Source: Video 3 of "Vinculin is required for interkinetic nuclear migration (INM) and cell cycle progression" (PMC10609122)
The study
In the chick embryonic neural tube, neural stem cells span the epithelium from the apical (ventricle) to the basal side, and their nuclei move between the two during the cell cycle (interkinetic nuclear migration). The authors track nuclei in cultured slices to test what actomyosin contraction and the actin-binding protein vinculin do in this movement.

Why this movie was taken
It is the drug-treated member of a set on the apical-to-basal leg, alongside control and vinculin-knockdown movies. Embryos were electroporated at stage HH12 with a control shRNA, membrane-GFP (green, outlines of transfected cells) and H2B-RFP (magenta, their nuclei). After 8–10 h, 250 µm slices were cut; this one is in 12.5 µM blebbistatin, a myosin II inhibitor. Single confocal view, 40× objective, a frame every 5 min; clock (h:min) runs 00:00 to 09:20. Apical is left, basal right, as labelled. A white line marks one tracked cell's trajectory. No scale bar.

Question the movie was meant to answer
With myosin II inhibited, how does the tracked nucleus move along the apical-basal axis over time?

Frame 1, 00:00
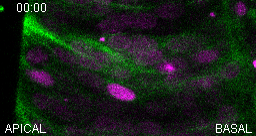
Neural stem cells of the chick neural tube form a pseudostratified epithelium, in which each thin cell reaches from the ventricle to the basal side and its nucleus occupies only one level. The H2B-labelled nuclei accordingly lie staggered at many depths, most of them ovals stretched roughly along the apical-basal axis, as expected of nuclei squeezed into narrow processes. Membrane-GFP picks out one strongly labelled process that is broad at the ventricular surface and runs basally among the nuclei, so apical attachment looks intact here.

Normally these nuclei divide at the apical surface, move basally in G1, replicate DNA away from the ventricle and return in G2. Known candidates for driving the basal leg include actomyosin contraction behind the nucleus, microtubule motors, and passive displacement by crowding neighbours. Blebbistatin blocks myosin II's force-producing cycle, so stalled or slower basal travel would implicate contraction, while continued travel would point to other forces.

At time zero, one nucleus lies close to the ventricle and a brighter one sits deeper. Both are smooth ovals, consistent with interphase, and neither shows a clear mitotic figure. A few small, intense H2B spots are probably condensed or fragmented chromatin from dying cells. No trajectory is drawn yet, so neither the tracked cell nor any drug effect can be identified from this frame.

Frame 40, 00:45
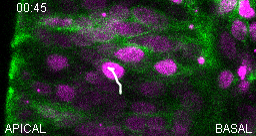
The tracked nucleus, now identifiable as the brighter, deeper one, makes little or no net progress toward the basal side over 45 min. Its trajectory runs mostly sideways and slightly apically, with most of the displacement by 00:30. Neighbouring nuclei shift sideways with it and the ventricular surface moves the same way apically, so most of this path is probably slice drift. Measured from that surface, the nucleus stays at nearly constant depth, about midway through the epithelium.

It also becomes shorter and rounder. It keeps a smooth outline without condensed chromosomes, so this is not mitotic rounding. Lower squeezing by a relaxed cortex could explain the change, as could nuclear rotation or a shifting focal plane.

The nucleus nearest the ventricle appears to end up farther from it, although the focus shift makes its identity less certain. If it is the same nucleus, basal movement is not abolished everywhere. The tracked pause fits myosin II inhibition, but a normal pause is equally possible this early.

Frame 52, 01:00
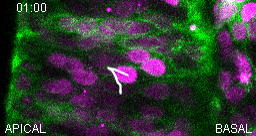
The tracked nucleus now shifts basally, by roughly half its own length, after barely moving until 00:50; most of the shift comes by 01:00. Its smooth H2B outline still indicates interphase. The drawn path overstates the step because its end lagged at the nucleus's apical edge at 00:55. The ventricular surface also moves slightly basally, leaving a smaller net gain in depth.

The nearest neighbour alongside shifts basally too, whereas the one just basal to them appears to move apically, bringing all three close together. Opposite movements cannot come from simple slice drift, so nuclei are probably rearranging locally, perhaps through crowding or microtubule-based transport. However, several nuclei appear abruptly nearer the ventricle at 01:00 and others change brightness, so a focal shift may contribute to the apparent movements.

This weakens the idea that the earlier pause was a full block: some basal displacement seems possible in blebbistatin. One brief step cannot show sustained migration, and residual myosin activity remains possible.

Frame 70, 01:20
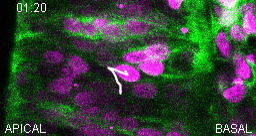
The tracked nucleus stalls again: after its brief basal step it gains almost no depth in 20 min, and its path only hooks slightly while the ventricular surface stays nearly still. The step has therefore not become sustained basal migration, which fits reduced actomyosin drive, although an ordinary pause remains possible. Its smooth H2B outline still indicates interphase. It lengthens into a tilted oval, so the earlier rounding was not lasting; this weakens cortical relaxation as its explanation and favours rotation, changing focus or local squeezing.

The two close neighbours also nearly hold their depth. By contrast, a fainter nucleus beside the cluster moves apically by about half its length, mostly after 01:10. If it is one nucleus throughout, some nuclear movement persists in blebbistatin, perhaps through microtubule motors, crowding or residual myosin activity. The nucleus that joins the cluster at 01:10, and those that sharpen beyond the basal edge, more likely entered focus than migrated.

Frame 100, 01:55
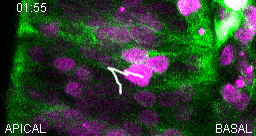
The tracked nucleus resumes basal travel, gaining about a third of its length by 01:30. The epithelium shifts slightly basally too, so the true depth gain is a little smaller. The nucleus has now moved twice with a pause between, so the 01:20 stall was a pause rather than an arrest. Without the control for comparison, whether blebbistatin slows it remains open.

From 01:30 its outline merges with that of the bright neighbour basal to it, and by 01:40 the whole cluster has rearranged. Two overlapping nuclei now lie along the drawn path, and another bright nucleus sits just beyond them on the basal side. If the tracked nucleus is the more basal of the overlapping pair, it has passed its neighbour, which is possible because each nucleus moves within its own process, and gained over half its length. If it is the more apical one, it has barely moved since 01:30. The merged outlines cannot decide this, and so many nuclei changing place in five minutes suggests that a focal shift contributes. Pushing by neighbours, microtubule motors or residual myosin activity could move it; none is visible here.

The nuclei keep smooth interphase outlines.

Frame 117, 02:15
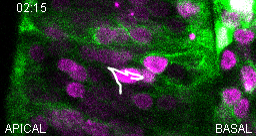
The tracked nucleus now reverses: it moves apically by a third to half of its length, mostly after 02:00, cancelling what it gained since 01:20. The ventricular surface and the bright nucleus just basal to it hold almost still, so tissue drift does not explain the retreat. The nucleus stays in interphase, with no condensed chromosomes, and becomes longer and narrower along the apical-basal axis.

After more than two hours, its net basal advance is about 0.4 of a nuclear length, essentially the step made by 01:00. It can still move under myosin II inhibition, but the latest step is not retained. One possibility is that actomyosin behind the nucleus normally prevents backsliding; microtubule transport or pushing by neighbours could also produce the retreat.

A dimmer nucleus emerges on its basal side as their overlap clears. This, with a focal shift around 02:05, makes the exact retreat uncertain: the bulky body at 01:55 may have included both nuclei, exaggerating both the earlier advance and this reversal.

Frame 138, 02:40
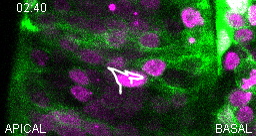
The tracked nucleus stalls again: by 02:40 its centre lies only slightly more basal than at 02:15, by about a tenth of its length. Its path ends in a short sideways hook, so it gains almost no depth. Its H2B outline remains smooth and interphase-like. Under myosin II inhibition, then, its small steps still do not add up to sustained basal migration.

The dimmer nucleus on its basal side merges with it around 02:25 and is no longer distinct by 02:30, so overlap or focus still limits how precisely its edges can be read. The pair nearer the ventricle drifts basally, only slightly more than the tissue.

Beyond the basal edge, a labelled cell at the limit of the field appears to enter mitosis. It is probably emigrated neural crest, since the labels were delivered to the neural tube. At 02:20 its H2B changes from a smooth oval into a dense mass with irregular arms, and by 02:35 membrane-GFP outlines a rounded cell body around it. Condensed chromatin in a rounding cell fits prometaphase better than death or squeezing. A compact H2B fragment beside it from 02:25 may be unrelated debris.

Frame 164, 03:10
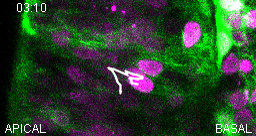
The tracked nucleus takes another basal step under myosin II inhibition, advancing by about a third of its length, mostly between 02:50 and 03:00, then nearly stopping. The ventricular surface and basal edge hold almost still, and the neighbour alongside slips slightly apically, so slice drift does not explain the gain. Basal force is therefore still available but acts intermittently, probably through microtubule motors, crowding or residual myosin. A dimmer nucleus shows on its apical side by 03:10; if it previously overlapped the tracked one, the step is overestimated.

Near the basal edge, an irregular bright nucleus shifts sideways into a small H2B body and becomes a smooth oval by 03:10. Overlap, or a micronucleus meeting it, could explain this.

Beyond the edge, the mitotic cell divides. Its chromatin is one bulky mass at 02:50 and two compact masses, more than a nuclear length apart, at 02:55. By 03:00 membrane-GFP narrows between them into two rounded halves, so a cleavage furrow ingresses even in blebbistatin. In HeLa cells, 25 µM blebbistatin blocks cytokinesis (PMC4886532), so furrowing here suggests that myosin II inhibition is incomplete, at least in this cell. The nearer daughter's chromatin rounds up by 03:10.

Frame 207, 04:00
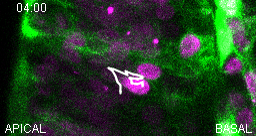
The tracked nucleus again fails to build on its last basal step. It roughly holds its depth throughout, and a small apical dip at 04:00 is no larger than its usual variation between frames, while its neighbour and the basal edge barely move. After four hours in blebbistatin it lies at most about 0.9 of a nuclear length deeper than at the start, all gained in intermittent steps, as expected if actomyosin normally sustains or secures basal progress.

The nucleus near the basal edge travels mainly sideways and becomes rounder and dimmer. A small H2B body touches its tip from 03:25 to 03:40, then is gone from there; a similar body lies more apically at 03:50. This favours a separate chromatin fragment passing by over fusion with a micronucleus.

Beyond the edge, the nearer daughter of the division expands from a compact mass into a smooth, elongated oval by 03:35, as chromatin decondenses on exit from mitosis. A second labelled nucleus at the limit of the field, separated from it by membrane-GFP at 03:15, is probably its sister. The cell therefore seems to have divided into two despite blebbistatin, although the sister is only partly in view.

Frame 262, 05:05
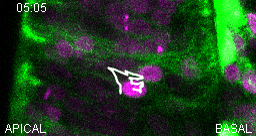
After five hours in blebbistatin, the tracked nucleus makes no further lasting basal progress. It edges basally by about a fifth of its length until 04:20, loses this by 04:30, then nearly stops, while the ventricular surface and close neighbour hold their depth. It also shortens and rounds, so part of the apparent loss may come from rotation or focus. Another small gain is not kept, which again fits weak actomyosin support for sustained movement, although this nucleus could simply have finished its basal leg.

A nucleus nearer the ventricle instead creeps basally by about a third of its length, so some basal displacement continues here, probably through crowding, microtubule motors or residual myosin. A second nucleus appears on its apical side by 04:50, more likely from another focal plane.

A thin H2B bar close to the ventricle, present since about 04:45, is under half as long as the tracked nucleus and sits in no visibly rounded cell. A metaphase plate seen edge-on is possible, but condensed debris is likelier. The nucleus near the basal edge fades almost completely by 04:40, probably leaving focus; the dim one there later may be different.

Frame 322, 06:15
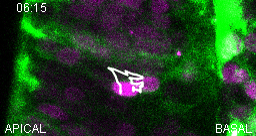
After six hours in blebbistatin, the tracked nucleus is losing depth again. It slips apically by about a third of its length in uneven small shifts, with a brief basal rebound near 06:00, while the basal edge holds and the ventricular surface shifts only slightly. Its own apical edge moves too, so overlap alone does not explain the loss. Its H2B outline stays smooth.

The neighbour moves mainly sideways into place on its basal side, mostly after 05:50. Much of the slip precedes this, so crowding could at most add to it. Retreat without a visible push fits weak actomyosin support behind the nucleus, although an early G2 return cannot be excluded.

The more basal nucleus of the pair nearer the ventricle edges basally until 05:35, then seems to stretch further. By 05:55 this stretched body resolves into two nuclei, and the original lies about where it was at 05:05. Its apparent advance is therefore mostly overlap, and no net basal gain is shown.

The H2B bar near the ventricle fades by 05:25 and is gone by 05:40. It lasted about 40 min without visible daughters or a rounded cell, which favours debris over metaphase.

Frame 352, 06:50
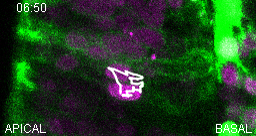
The tracked nucleus makes no basal progress. Its bright H2B core holds its depth throughout, and the apparent lengthening on its apical side comes from a dimmer, mottled part that shows most clearly after 06:40, probably a second nucleus overlapping it. The drawn path moves apically only because its end catches up with the earlier slip. No condensed chromosomes suggest mitosis.

Its close neighbour travels apically by roughly its own length or more, going from the tracked nucleus's basal side to its apical side, mostly after 06:25. Passing a nearly stationary nucleus rules out slice drift and fits the two nuclei occupying separate processes. The neighbour may be returning in G2, perhaps by dynein on microtubules, as in rat cortex (PMC4999518), though crowding or residual myosin could contribute. Its departure without any basal rebound suggests that it was not what held the tracked nucleus back.

A small, compact H2B body also moves steadily apically while another stays put. It is probably debris from a dying cell, perhaps carried by a moving cell.

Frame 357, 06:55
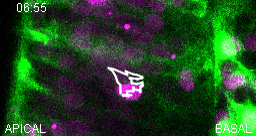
The tracked nucleus shows no convincing migration in these five minutes, because most of the change comes from a different optical plane through the slice. Nuclei across the epithelium are replaced at once, an oval one appears just inside the basal edge, and the strongly membrane-GFP-labelled cells beyond that edge take on new outlines. Neither nuclear migration nor cell movement is likely to rearrange so many cells together in one interval, while the ventricular surface and basal edge stay nearly in place.

The tracked nucleus's basal end holds its position, but its dimmer apical part disappears, leaving a shorter, bright body. Its centre therefore seems to step basally without real travel. The lost part was probably a second nucleus overlapping it, although the same nucleus cut at another level would look similar.

The neighbour that had just passed apically is also gone, probably out of focus, so whether it continues toward the ventricle cannot be followed. This interval neither supports nor weakens a role for myosin II.

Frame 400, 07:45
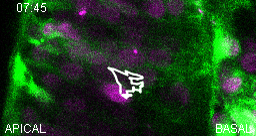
The tracked nucleus loses depth again under myosin II inhibition. It roughly holds its place until 07:35, apart from a small apical shift around 07:20 that the ventricular surface and basal edge share, then its centre moves apically by about a quarter to a third of its length by 07:45. The tissue stays almost still during this last step, and the nucleus's basal end retreats too. However, H2B dims and the nucleus lengthens again, so part of the step could be refocusing. Its depth is now close to where it began, so after nearly eight hours its gains remain unsecured, which fits weak actomyosin support, although early G2 return would look similar.

Next to the ventricle, a cell strongly labelled by membrane-GFP swells into view from 07:05 as a rounded body joined by a narrow neck to its apical foot, then narrows to a slender process by 07:35. At 07:15 its small nucleus consists of two or three dense H2B lobes rather than a smooth oval, and it still looks lobed at 07:30. Lobed chromatin could mean nuclear fragmentation in a dying cell or a multilobed nucleus after an imperfect division; a plain nucleus passing through focus explains it less well. The cell keeps its apical attachment in blebbistatin.

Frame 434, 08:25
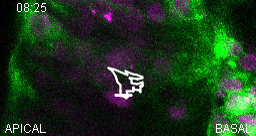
The tracked nucleus stalls once more under myosin II inhibition. It edges slightly basally until 08:05, slips back by 08:15 and regains about as much by 08:25, shifts barely above the variation between frames. The new apical end of its path comes at 07:50, mostly catching up with the 07:45 slip. H2B dims without condensing, so changing focus limits the reading. A nucleus that stays mid-epithelium this long without accelerating apically does not look like one in a rapid G2 return, which slightly weakens that alternative.

Near the ventricle, the more apical of two H2B-positive nuclei moves apically by roughly half its length, mostly by 08:10, and sits rounded beside the surface. Its deeper neighbour is lost by 08:00. A second rounded cell, outlined by membrane-GFP, takes up the space just basal to the first, and at 08:05-08:10 it holds only sparse, clumped H2B. Clumping could be chromatin condensing near mitosis or in a dying cell, but a grazing cut through a nucleus would also look patchy. The apical nucleus could be on a G2 approach, perhaps microtubule-driven or using residual myosin, but its H2B does not condense and it later blurs.

The nucleus appearing near the basal edge at 08:10 probably entered focus; five minutes is too short for it to have migrated there.

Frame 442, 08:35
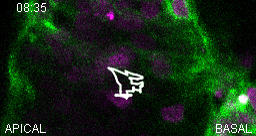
The tracked nucleus stays stalled under myosin II inhibition. Its depth changes by no more than its usual frame-to-frame variation, and its path gains no new segment. The cells around it barely change until 08:30. By 08:35 nuclei across the tissue have been replaced or sharpened together, and the large membrane-GFP-rich body at the basal edge has given way to a thin, continuous border. That points to another focal shift, so the enlarged, angular nucleus deep to the tracked one is probably cut at a new level rather than migrating.

The rounded nucleus beside the ventricle is lost in the same shift, so its possible G2 approach cannot be followed to mitosis. The sharper border suggests that the epithelium keeps its basal boundary here despite blebbistatin.

Beyond the basal edge, a small bright spot inside a membrane-GFP-rich cell at 08:30 is followed by a compact round body, intense for both H2B and membrane-GFP. This could be a shrunken dying cell or engulfed debris, although the new plane may simply have exposed it.

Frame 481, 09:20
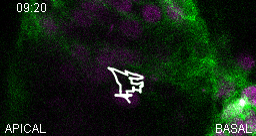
The tracked nucleus ends the movie without a sustained basal advance under myosin II inhibition. It slips slightly apically by 08:50, then moves basally by about 0.4 of its length by 09:10, while H2B dims as it blurs. Over more than nine hours its path loops back almost level with its start, partly because the tissue itself has drifted apically. Measured from the ventricular surface, it ends roughly half a nuclear length deeper, or less than a tenth of the epithelial thickness. Intermittent steps have not added up to migration across the epithelium, which fits actomyosin driving or securing the basal leg. A single nucleus of unknown cell-cycle phase cannot prove it, and drift and blurring limit the exact net depth.

By contrast, an H2B-positive nucleus nearer the ventricle appears to travel apically by more than its own length between 08:55 and 09:20, elongated along its route. If it is one nucleus, fast apical transport survives blebbistatin, probably on microtubules in G2. Neighbours changing focus could mimic this.

Beyond the basal edge, the compact bright body persists against a membrane-GFP-rich cell and shrinks by 09:20, favouring dying or engulfed material.

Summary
Neural stem cells of the chick neural tube span the epithelium as thin processes. Their nuclei normally travel basally in G1 and return apically in G2 to divide. In other work, actomyosin, microtubule motors and crowding have all been implicated in the basal leg (reviewed in PMC4309187).

Here, with myosin II inhibited, the tracked nucleus began about midway through the epithelium and stayed near there. Its early path (to 00:45) was mostly slice drift. It stepped basally by 01:00, again by about 01:30, and by 03:00, but paused between steps and lost the second gain at 02:15. Measured from the ventricular surface, it was deepest at 03:00–03:50, about 0.9 of a nuclear length or 12% of the epithelial thickness beyond its start. It then slipped apically until 06:15, held, slipped again at 07:45 almost to its starting depth, hovered, and edged basally after 08:50. It never showed condensed chromosomes. Other nuclei did move: the close neighbour passed apically at 06:25–06:50, and one nearer the ventricle crept basally by about a third of its length from 04:00 to 05:05. A cell beyond the basal edge went through mitosis and formed a furrow at 02:55–03:00. Apical feet and the basal boundary remained recognisable. Basal force therefore seems weakened or unsecured rather than absent, although focal shifts, especially at 06:55 and 08:35, blur individual steps.

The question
Largely answered for this one nucleus. In blebbistatin it moves back and forth in short, intermittent steps and makes no sustained basal progress, ending about half a nuclear length deeper than it began once drift is removed.

In the companion control movie, the tracked nucleus also pauses and first moves slightly apically, so pauses alone are not the drug's signature. But it then crosses well over half the epithelium, about six nuclear lengths, from near the ventricle at 01:10 to the basal side by 07:35, and goes from mid-depth to the basal quarter in under three hours. The treated nucleus, starting mid-depth, never makes that second half in nine hours.

The contrast fits myosin II driving or securing basal travel. It cannot establish this alone: one nucleus of unknown cell-cycle phase is followed in each movie, and the treated one starts mid-depth and may already have finished its basal leg.

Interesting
1. Basal steps are repeatedly reversed (02:15, 04:30, 05:05–06:15, 07:45). Actomyosin might act as a ratchet against backsliding. Confidence is low to moderate, because overlap and focus distort steps. Test: three-dimensional tracking of many G1 nuclei, comparing step size and reversal rate with control, with myosin reporters behind the nucleus.

2. The neighbour moves apically past the nearly stationary tracked nucleus (06:25–06:50), and another appears to move apically at 08:55–09:20. Apical transport may depend less on myosin II, perhaps using dynein, as in rat cortex (PMC4999518). However, in the companion basal-to-apical movie in blebbistatin, the tracked nucleus nears the ventricle at first, then falls back and gains nothing overall, so confidence in the idea is low. Test: a cell-cycle reporter with dynein inhibition, with and without blebbistatin.

3. Beyond the basal edge, a labelled cell, probably emigrated neural crest, condenses its chromatin (02:20), rounds up, separates it into two masses at 02:55 and furrows between them. Since 25 µM blebbistatin blocks cytokinesis in HeLa cells, and the drug is poorly soluble and degrades under blue light (PMC4886532), myosin II may be only partly inhibited here, which would help explain the residual nuclear steps. Confidence is high for the division and low to moderate for partial inhibition. Test: phospho-myosin or cortical-recoil measurements in the slices, with a photostable blebbistatin derivative.

